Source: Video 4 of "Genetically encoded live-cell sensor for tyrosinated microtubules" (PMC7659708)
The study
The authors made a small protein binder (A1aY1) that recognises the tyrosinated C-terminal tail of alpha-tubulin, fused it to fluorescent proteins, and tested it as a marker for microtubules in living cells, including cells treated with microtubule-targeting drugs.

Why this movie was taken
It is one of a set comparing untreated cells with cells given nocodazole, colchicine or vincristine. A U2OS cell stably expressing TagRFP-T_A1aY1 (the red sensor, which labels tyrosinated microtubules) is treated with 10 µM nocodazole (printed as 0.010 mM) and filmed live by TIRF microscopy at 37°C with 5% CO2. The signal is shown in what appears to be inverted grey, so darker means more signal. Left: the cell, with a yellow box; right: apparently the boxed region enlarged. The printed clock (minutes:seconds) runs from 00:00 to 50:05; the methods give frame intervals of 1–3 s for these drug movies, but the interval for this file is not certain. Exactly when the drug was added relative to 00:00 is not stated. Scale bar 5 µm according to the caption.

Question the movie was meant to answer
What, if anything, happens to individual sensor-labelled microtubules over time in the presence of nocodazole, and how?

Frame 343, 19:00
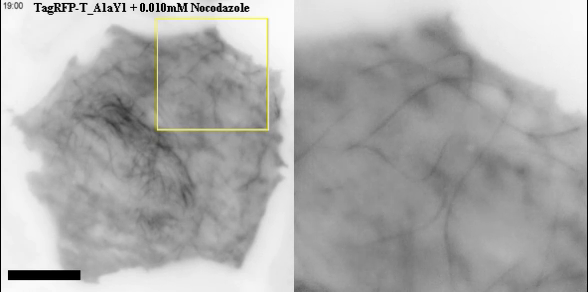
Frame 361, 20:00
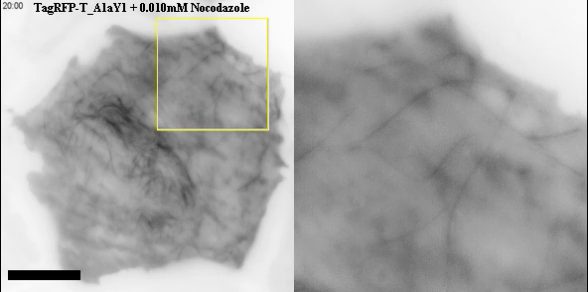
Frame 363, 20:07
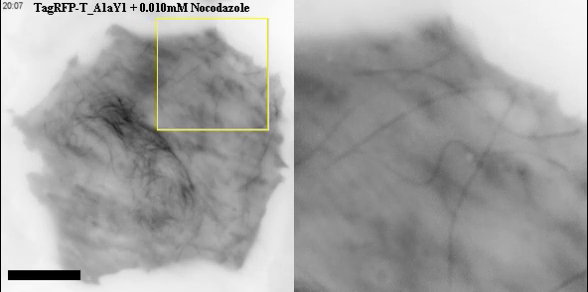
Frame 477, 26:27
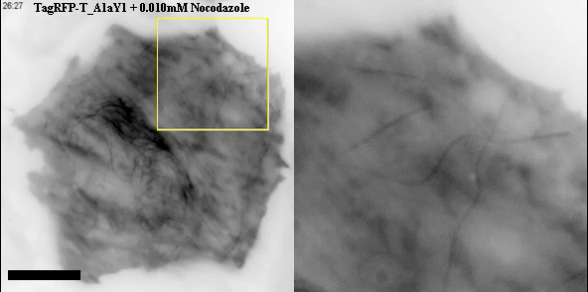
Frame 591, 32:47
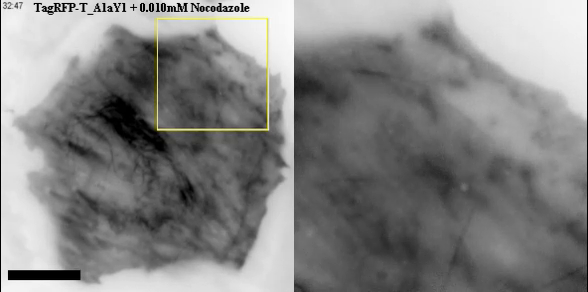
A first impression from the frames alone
Two signal-poor ovals flank a surviving microtubule and merge as it retreats. Seen: from about 17:07 two pale ovals lie inside the margin, with the straight filament running between them. It still divides them at 24:20 to 26:27. They become one continuous pale zone between about 27:07 and 30:00, as the filament's outer end withdraws. That zone then widens with a sharp inner border. Inference: a single microtubule may hold a ridge of cytoplasm or ER against the ventral membrane, and its loss may let the thick cytoplasm pull back. The notes treat the pale zone as a late contractility effect, but its origin is about ten minutes earlier and looks tied to particular filaments. The reverse order is also possible: withdrawing cytoplasm may remove the filament.

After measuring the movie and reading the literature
One fading microtubule visually splits a pale zone
In one nocodazole-treated cell, two pale ovals near the edge are mostly one pale patch with a single microtubule drawn across it, so their "merging" is mainly that microtubule disappearing; why the patch forms and later widens is untested.

What could not be tested comes first: there is one nocodazole cell, one dividing filament, and no membrane, volume or ER marker. The cause of the pale zone is therefore open.

As nocodazole strips microtubules from this cell, a signal-poor patch appears just inside the margin. The first reader saw two ovals held apart by a surviving microtubule, merging when it retreats. The picture is real: both ovals are present by frames 271-285, earlier than noted, with a straight filament between them, and by frame 477 a strict brightness contour joins them.

The mechanical reading is not supported. The divider is a narrow line of microtubule-like width, 11-15 grey levels high. If it held up a ridge of cytoplasm, brightness beside it should fall when its end withdraws. In 7 of 10 flank comparisons brightness rose instead; in 3 it fell by 0.8-2.3. A broad shoulder did exist early, but at the outer offset it shrank from 8.5 to about 2 grey levels before the tip passed. The measure detects an injected ridge and ignores an injected line. Against this reading, small residual shoulders at two offsets declined around or after tip passage, so a faint ridge below about 5 grey levels remains possible. Most of the merging is the removal of a line drawn across one pale zone. I class the novelty as artefact in that sense; the zone itself is real.

The zone is pale only relatively: about 73-88 while the interior climbs from 108 to 173. Cell thickening, released sensor and display scaling cannot be separated here.

A different filament is more interesting. One transverse microtubule, of three filaments examined, lies on the zone's inner border and loses its end from right to left between frames 551 and 623. Cytoplasm just inside it clears in the same order; deeper bands show no such order. Clearing follows filament loss at 10 of 13 positions and precedes it at 3, but two of three fixed bands lead it, and mid-filament steps are small. The positions belong to one event. A retracting cytoplasmic edge carrying the microtubule fits at least as well as a fence.

The paper reports end-on shrinkage, and Fig. 7B shows this region and its widened zone without comment. Three other movies give no test. Membrane pulling by shrinking ends (PMC7090928) and nocodazole-driven contraction (PMC7399486) are the closest opened results.

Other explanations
1. The septum filament props up a faint ridge of cytoplasm/ER that collapses with it (about 12%). For: early shoulder; small late declines at offsets 2 and 8. Against: most of the shoulder went with the filament still present; 7 of 10 flanks rose, not fell.
2. Withdrawing cytoplasm removes the septum filament (about 8%). For: the zone was already there and growing. Against: the pale zone flanked the intact filament for about 200 frames, and it then shortened from its outer end.
3. Display or drift artefact (about 5%). Against: margin stable to 0.1 px, no splices. Display scaling or illumination depth may contribute to the interior's rise, but cannot make a narrow divider.
4. For the LATER widening only, mechanism untested: a retracting sheet or edge carries both the transverse microtubule and the cytoplasm (about 60%); unrelated right-to-left processes (about 25%); the microtubule acts as a fence whose loss releases the border (about 15%). Order does not decide: 10 of 13 positions follow filament loss and 3 precede it by one measure, but two of three fixed bands lead it.

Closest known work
Nearest opened: PMC7090928 (passages): shrinking microtubule ends pull membrane tubes in vitro, and it cites ER tubules pulled by depolymerising ends in cells. Same: membrane moving with a shrinking end. Differs: tubes at the tip with a membrane marker, not a cytoplasmic border along a filament. What is left as new is only a single untested association (transverse filament and border, 1 event).
PMC7399486 (opened, passages): nocodazole, GEF-H1 release, RhoA activation, rounding and smaller cell area. Same: general contraction that could widen a pale periphery. Differs: no single microtubules.
PMC8732269 (opened, passages): ER position depends on ER-microtubule binding proteins in U2OS. Differs: no drug-timed border.
PMC7924876 (abstract only, not opened): keratin network retraction after inhibition of actin and tubulin polymerization (latrunculin B, nocodazole; alone or combined).
A classic ER-retraction study I recalled was not in the open collection: an untested lead.

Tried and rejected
Broad ridge collapsing at tip passage: sought with a flank measure checked by injected ridges; no ridge of 5 or more grey levels collapsing. Third filament, upper-left of oval A: retreats about frames 440-470 with no border step visible by eye. Automatic septum tip tracking in a check was unreliable after frame 505 and not used. Drift, duplicates and splices checked. The printed scale bar makes the cell only about 19 µm wide and disagrees with Fig. 7B about twofold by rough estimate, so no micrometre values are given. Word-based literature searches found no report of a single microtubule bounding a clearing zone; limited coverage.

